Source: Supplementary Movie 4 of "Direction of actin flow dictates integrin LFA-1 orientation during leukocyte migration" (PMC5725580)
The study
The authors insert GFP into the head of the integrin LFA-1, an adhesion receptor of white blood cells, and use polarised fluorescence microscopy to ask whether the receptor takes up a particular orientation on the surface of migrating Jurkat T cells.

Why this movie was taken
It shows a live Jurkat T cell on glass coated with the LFA-1 ligand ICAM-1 (10 µg/ml), expressing αL-T (label "aL-T-GFP"), a fusion shortened to restrict how GFP can turn relative to the integrin. It is a single-panel emission anisotropy TIRF movie of the surface near the coverslip. Colour is anisotropy, calculated from emission parallel and perpendicular to the polarised excitation; it is not brightness or amount of protein. No colour key is visible in the frames seen; blue is presumably low and red high. Black is masked background. Values are averaged over 3 × 3 pixels. One frame per 10 s, clock 0 to 170 s. Scale bar 5 µm.

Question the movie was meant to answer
How is the anisotropy of the tagged integrin distributed over a migrating cell, and does it vary with position or direction along the cell edge?

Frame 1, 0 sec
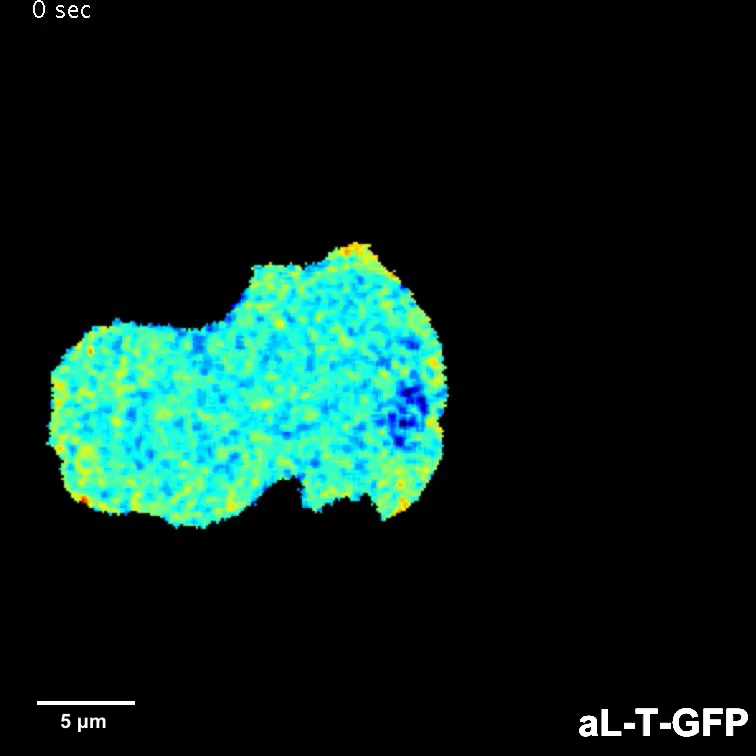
A Jurkat T cell is spread on ICAM-1, the ligand that its integrin LFA-1 (αLβ2) grips during crawling. From other work, LFA-1 extends and opens to bind ICAM-1, and force reaches its β2 tail from actin, which needs the tail's talin- and kindlin-binding motifs (PMC5062559). Actin polymerising at the leading edge flows rearward, so ligand-bound integrin is pulled between the moving cytoskeleton and fixed ligand, which could tilt many receptors the same way. In αL-T, GFP's restricted rotation lets its emission dipole report the orientation of the integrin head. If receptors align with the local edge or flow, anisotropy should change as the edge turns relative to the excitation polarisation.

The cell is already adherent, with a footprint about 21 µm long and two broad lobes joined by a waist. Most of its underside has intermediate, finely mottled anisotropy, only slightly higher in the narrower lobe. Freely turning cytoplasmic GFP in the study's companion cell is also finely mottled, so much of this grain is probably measurement noise. The margin averages higher than the interior: higher values sit in short stretches on both lobes, while one concave flank of the waist is lower. A low patch a few micrometres across lies just inside the broader lobe's rim; differently oriented receptors, energy transfer between crowded GFPs, or weak signal where membrane lifts off the glass could each explain it. One frame cannot show which lobe leads.

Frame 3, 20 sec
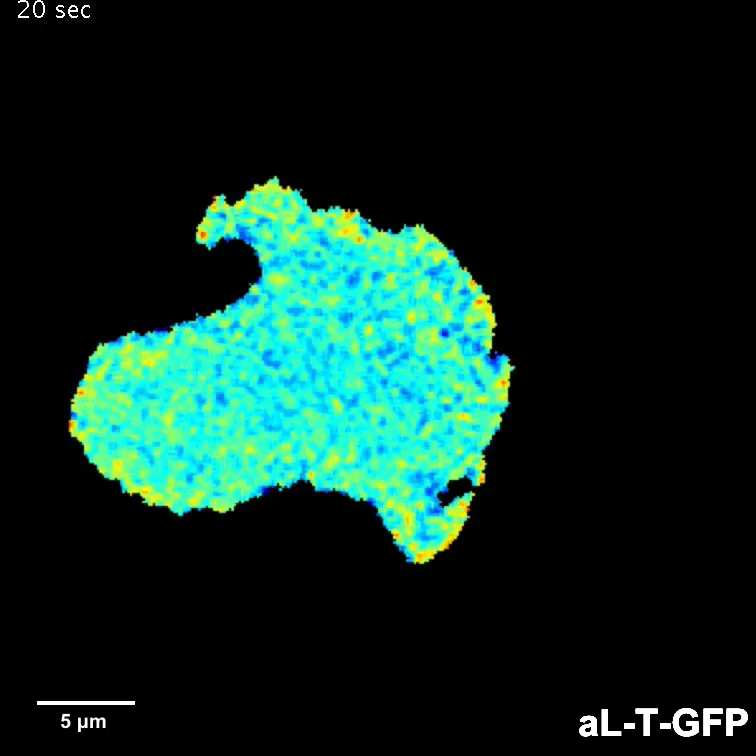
The broader lobe is now clearly the leading end: actin assembly is probably pushing its membrane outward while new LFA-1–ICAM-1 bonds hold the gained ground. Its front advances about 3.4 µm in 20 s, roughly 10 µm/min, and both flanks spread into wings, one curling back around the waist. The opposite lobe retracts only about 1 µm, so the footprint widens, lengthens and grows by about a quarter in area; rear release, probably by myosin II contraction and integrin detachment, lags behind protrusion.

The low-anisotropy patch has largely gone by 10 s, so it was not a lasting receptor domain. A gap in the footprint then opens near one wing beside low values, which favours, without proving, locally lifted membrane and weak signal.

Higher anisotropy reappears in patches along newly formed convex margin, while the concave waist flank under the curled wing runs lower, most clearly at 10 s. The retracting rear margin is as high as the advancing front or higher, so high values do not simply mark protrusion, and a simple dependence on edge direction is not yet evident. The interior remains mottled.

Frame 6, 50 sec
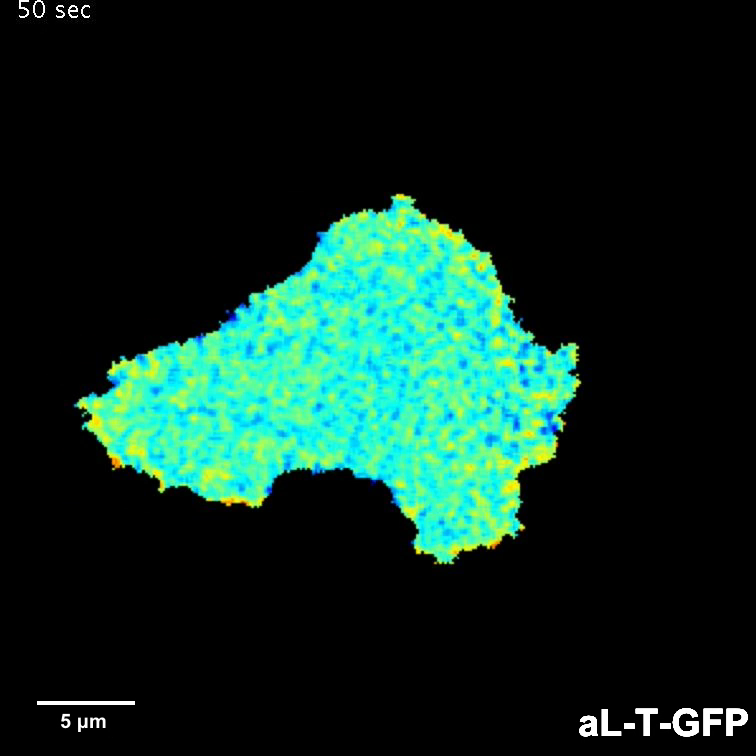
The T cell is becoming more polarised, concentrating its advance on a central nose while withdrawing the wing that had curled back around the waist. The nose gains about 3.3 µm in 30 s (6 to 7 µm/min), steadily but more slowly than the earlier advance, and ground gained there nearly equals ground given up by the wing, so the footprint's area hardly changes. The wing's hooked tip is lost by 30 s and its trailing side keeps retreating, probably because actin assembly there gave way to contraction and LFA-1 released ICAM-1. The tail's tip barely moves while its flanks draw in, leaving a ragged taper, as if residual adhesions still hold it against myosin tension.

The gap beside the other wing closed by 30 s together with its low anisotropy, strengthening the case for briefly lifted membrane and weak signal.

High anisotropy still marks parts of the front and, more strongly, the tail's outer margin. The withdrawing flank stays lower than the other margins even where it has straightened, so deep concavity is not required. Edge direction, retraction or weak signal remain possible, but freely turning cytoplasmic GFP in the study's companion cell also reads lower on edges facing one fixed way, so part of this one-sided difference may be optical.

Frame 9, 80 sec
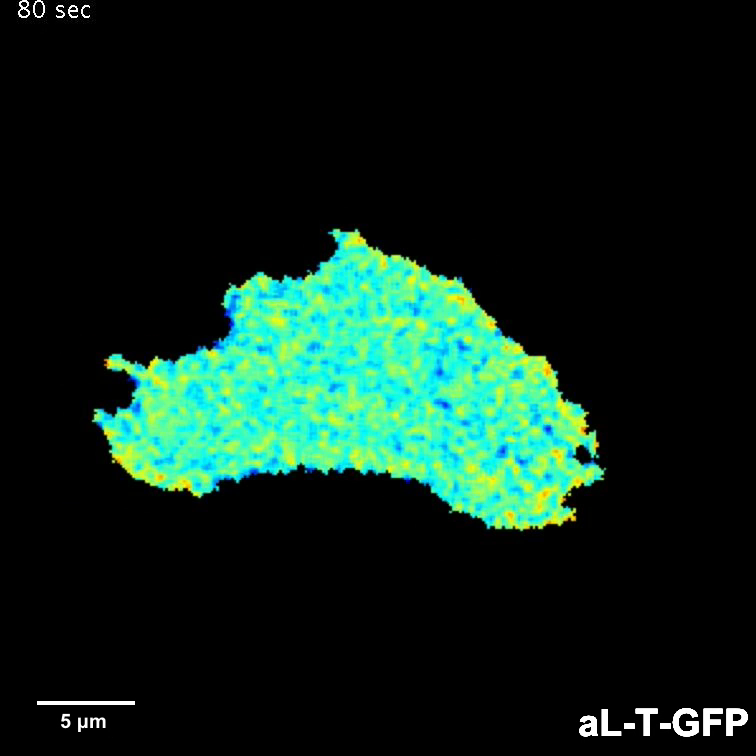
The T cell is turning its front: the margin beside the retracting wing pulls back by up to 3 µm, while the edge between the nose and the opposite wing fills in by nearly 3 µm. Actin-driven protrusion has probably shifted toward that side, but loss exceeds gain and the footprint's area falls by about an eighth. The nose itself gains only about 1 µm, almost none after 70 s. Both wings draw inward, narrowing the footprint from about 19 to 15.5 µm. A low patch appears just inside the nose at 60 s and fades by 70 s, and a small gap and notch open in the front at 80 s; both suggest briefly uneven contact with the glass.

At the rear, the membrane withdraws between two thin prongs, which lag like retraction fibres, probably because residual LFA-1–ICAM-1 bonds resist myosin tension.

High-anisotropy spots persist along the withdrawing front margin, and the tail's outer edge averages higher than the front, so retraction alone does not explain low values. Lows recur in the tail cleft and along parts of the concave flank, whereas the convex wing edge facing nearly the same way is often higher. Edge direction alone therefore fits poorly; local curvature, adhesion or weak signal may contribute. The interior remains mottled.

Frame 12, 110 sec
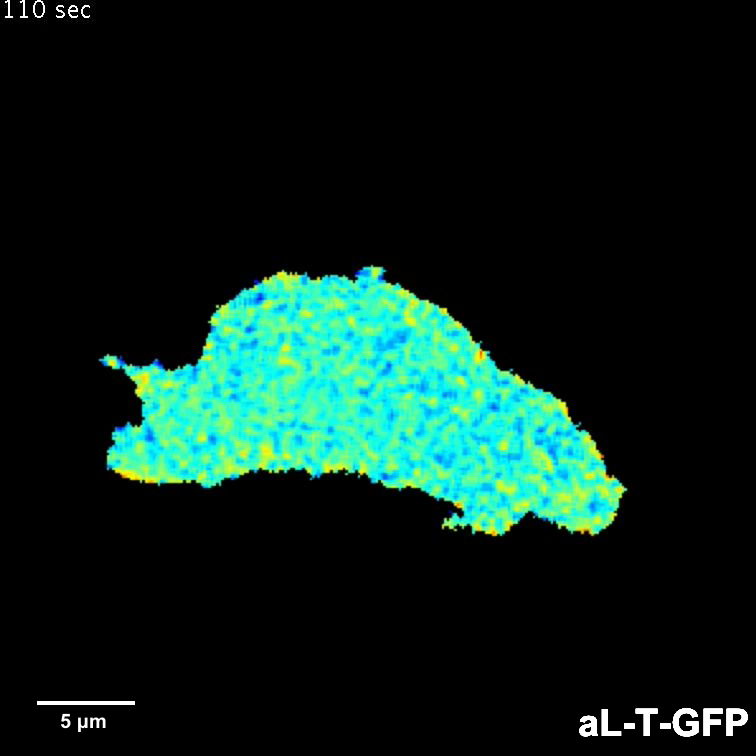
The T cell is reshaping its front more than it is advancing. The wing ending in a thin tip draws back about 2 µm by 90 s, probably as its actin loses support and weakly held LFA-1 lets go of ICAM-1. The bulge between that wing and the tail withdraws by up to 2 µm in the same 10 s, then spreads back by 110 s to about where it stood at 80 s. TIRF sees only membrane near the glass, so this could be renewed protrusion or membrane lifting and touching down again. The front's gap and notch close by 90 s, but the nose gains only about 1 µm in 30 s before tapering, and the opposite wing's margin becomes scalloped. The tail stays anchored, with one prong shortening and the other persisting.

Strongly low values roughly halve along the bulge's margin as it refills, but few high values replace them, and the opposite, concave waist shows no steady change. The most consistent high stretch is the tail's outer margin, which stays above the front although it is hardly advancing; tension on rear adhesions could align LFA-1 there, but nothing here reports load. The interior is slightly higher toward the tail than behind the front, most clearly at 90 s and in the same sense as in most earlier frames; receptor orientation, energy transfer between crowded GFPs or uneven illumination could explain this weak difference.

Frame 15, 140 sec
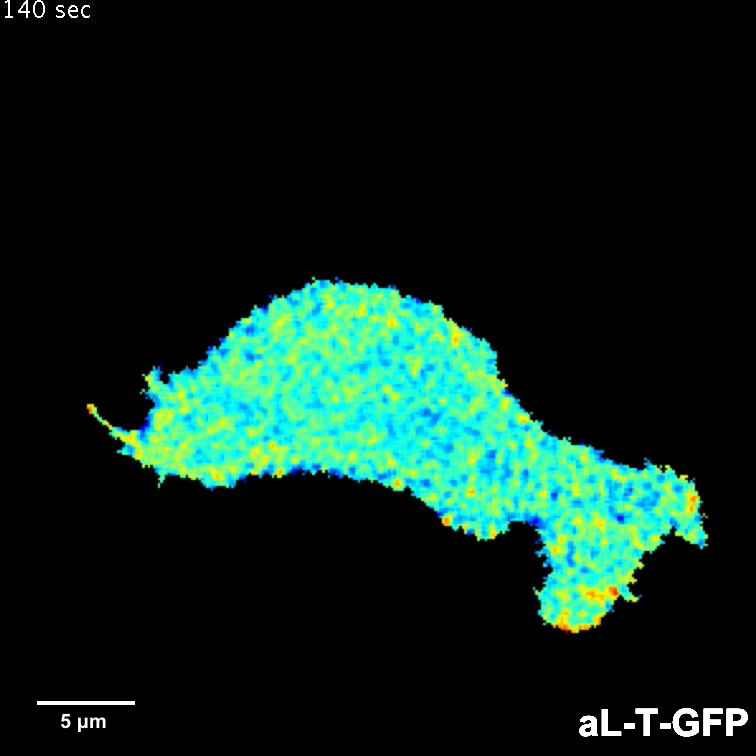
The T cell breaks its slow spell with a sudden forward burst that splits the front. Until 130 s it mainly shrinks: the nose tip barely advances, its shoulder draws in by about 2 µm, the scalloped wing shrinks, and membrane between the tail prongs withdraws by up to 2.7 µm, leaving a neck behind the nose. By 140 s, two lobes extend about 4 µm beyond it at nearly right angles, and the footprint gains roughly 50 µm² in one 10 s step. Advance above 20 µm/min may be rapid actin-driven protrusion, or lamella already formed off the glass settling onto ICAM-1, since TIRF sees only membrane close to it.

The tail narrows as its outer prong withdraws and its blunt tip gives way to a thin thread. The thread lies on ground the tail covered before 80 s, its end close to where a prong once stood, so it is probably a retraction fibre still held there and again near enough to the glass to be seen.

The tail's outer margin carries the highest stretch until 130 s. At 140 s high anisotropy marks both new lobe ends, most strongly the side lobe's, while the notch and parts of the neck's flank are low. Unequal values at differently facing tips permit an orientation effect, but low spots along the bulge keep the pattern mixed, and that edge faces the way that reads lowest throughout this cell. Tension-aligned LFA-1 in the protrusions is plausible but unproven; in other Jurkat cells β2 tension was most strongly associated with protrusion about 2.4 µm behind the edge (PMC5062559), not in the outermost rim.

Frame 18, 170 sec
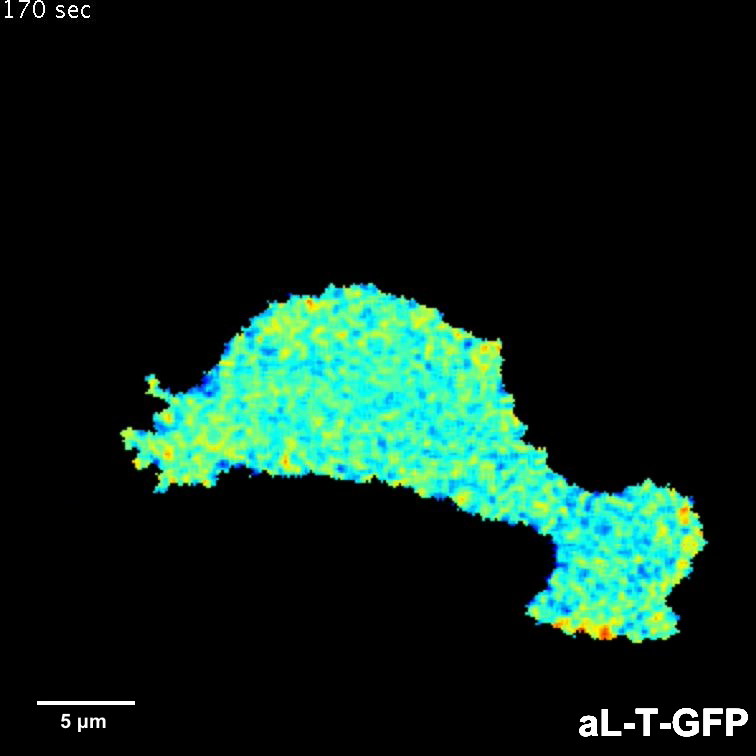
The T cell is consolidating its new front while drawing in the region behind it, leaving a spread front pad joined to the body by a thinner neck. The two lobes fuse by 150 s as membrane fills most of the space between them, yet their outer ends gain no more than about 0.5 µm in 30 s. Protrusion has therefore probably turned sideways, supported by new LFA-1–ICAM-1 bonds. At 150 s the pad also sends a finger nearly 3 µm long from its back edge, and a nub appears on the body's shoulder; by 160 s the finger has gone while the nub remains as a corner. The scalloped wing disappears by 160 s and the neck thins to about 2 µm before partly refilling, probably as contraction competes with renewed spreading. At the rear, the long thread is lost between 150 and 160 s, but the tail body stays put, still anchored.

High anisotropy persists at the side lobe's end in every frame, though it declines steadily, and less strongly along the other front edge; the front margin now averages higher than the tail's. The concave neck margins stay mostly low. The body's underside edge faces nearly the same way as the side lobe's end but lacks its strong band, so edge direction alone is insufficient. Receptors aligned by actin flow specifically at the leading margin would fit, though weak edge signal, and for the neck a fixed optical difference between opposite-facing edges, could still contribute.

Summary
A crawling T cell pushes its front out by actin assembly and holds the new ground by LFA-1 binding ICAM-1, while myosin tension and integrin release free the rear. That mechanism comes from other work; the movie shows its outcome. From 0 to 20 s the broad lobe became the front, advancing at about 10 µm/min. It focused into a nose by 50 s, turned as one wing withdrew by 80 s, and slowed until 130 s while a flank bulge withdrew and returned by 110 s. By 140 s two lobes had extended about 4 µm in 10 s; they merged by 150 s, leaving a spread pad joined to the body by a neck. Over 170 s the front gained about 13 µm but the rear only about 4, so the footprint lengthened from about 21 to 30 µm and the ragged tail probably stayed anchored. GFP anisotropy remained intermediate and mottled inside, with high and low values concentrated in short stretches of margin.

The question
Partly answered. Anisotropy varies with position: the outermost 0.7 µm averages higher than the interior in all 18 frames, and convex edges exceed concave or straight ones. Cytoplasmic GFP in the companion movie shows almost no rim excess and a weaker link to convexity, so the αL-T rim probably reflects the integrin rather than only dim signal. The highest stretch is the tail's outer margin until 130 s, then the new lobe ends from 140 s.

Direction is less clear. Edges facing one way always read lower than those facing the opposite way, but the control has a similar, fixed one-sided bias; an in-plane molecular axis should look alike on opposite edges, so slight misalignment of the two emission images probably contributes. After allowing for that and for curvature, edges facing along one line, both ways, read slightly higher from 0 to 90 s, as aligned receptors might, but not later. Recently advanced edges show no clear excess beyond curvature and direction. In other work, αV integrins in focal adhesions orient along the adhesion's long axis, the force direction (PMC10355215), so alignment where actin engages LFA-1 is plausible. One cell, no marked polarisation axis, no intensity image and one control cell leave energy transfer between GFPs and weak signal open.

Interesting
The pad's side edge kept high, slowly falling anisotropy from 140 to 170 s although net advance almost stopped. Actin may have kept flowing rearward there, holding LFA-1 aligned; the study's actin movie on ICAM-1 shows inward flow at lobe ends while the interior looks disordered. Moderately confident in the pattern, unsure of the cause; image actin flow and anisotropy together, then block actin assembly or mutate the talin-binding site in β2.

The tail's outer margin averaged higher than the front's in every frame to 130 s while barely moving. Rear adhesions under myosin tension may orient LFA-1 too, so alignment might report load rather than protrusion. Confident in the pattern, not in the cause; αV order in fibroblast lamellipodia can form without myosin II (PMC10355215), so inhibiting it would test whether the T-cell rear differs. Measure traction, and rotate the excitation polarisation to separate orientation from energy transfer.

The front stalled, then gained about 4 µm in 10 s (130–140 s). Lamella formed above the glass may have settled onto ICAM-1, making adhesion stepwise. The flank bulge, lost and regained within 30 s, may be a smaller case. The burst is clear, its cause is not; combine TIRF with lattice light-sheet or interference reflection imaging, with faster frames, and vary ICAM-1 density.

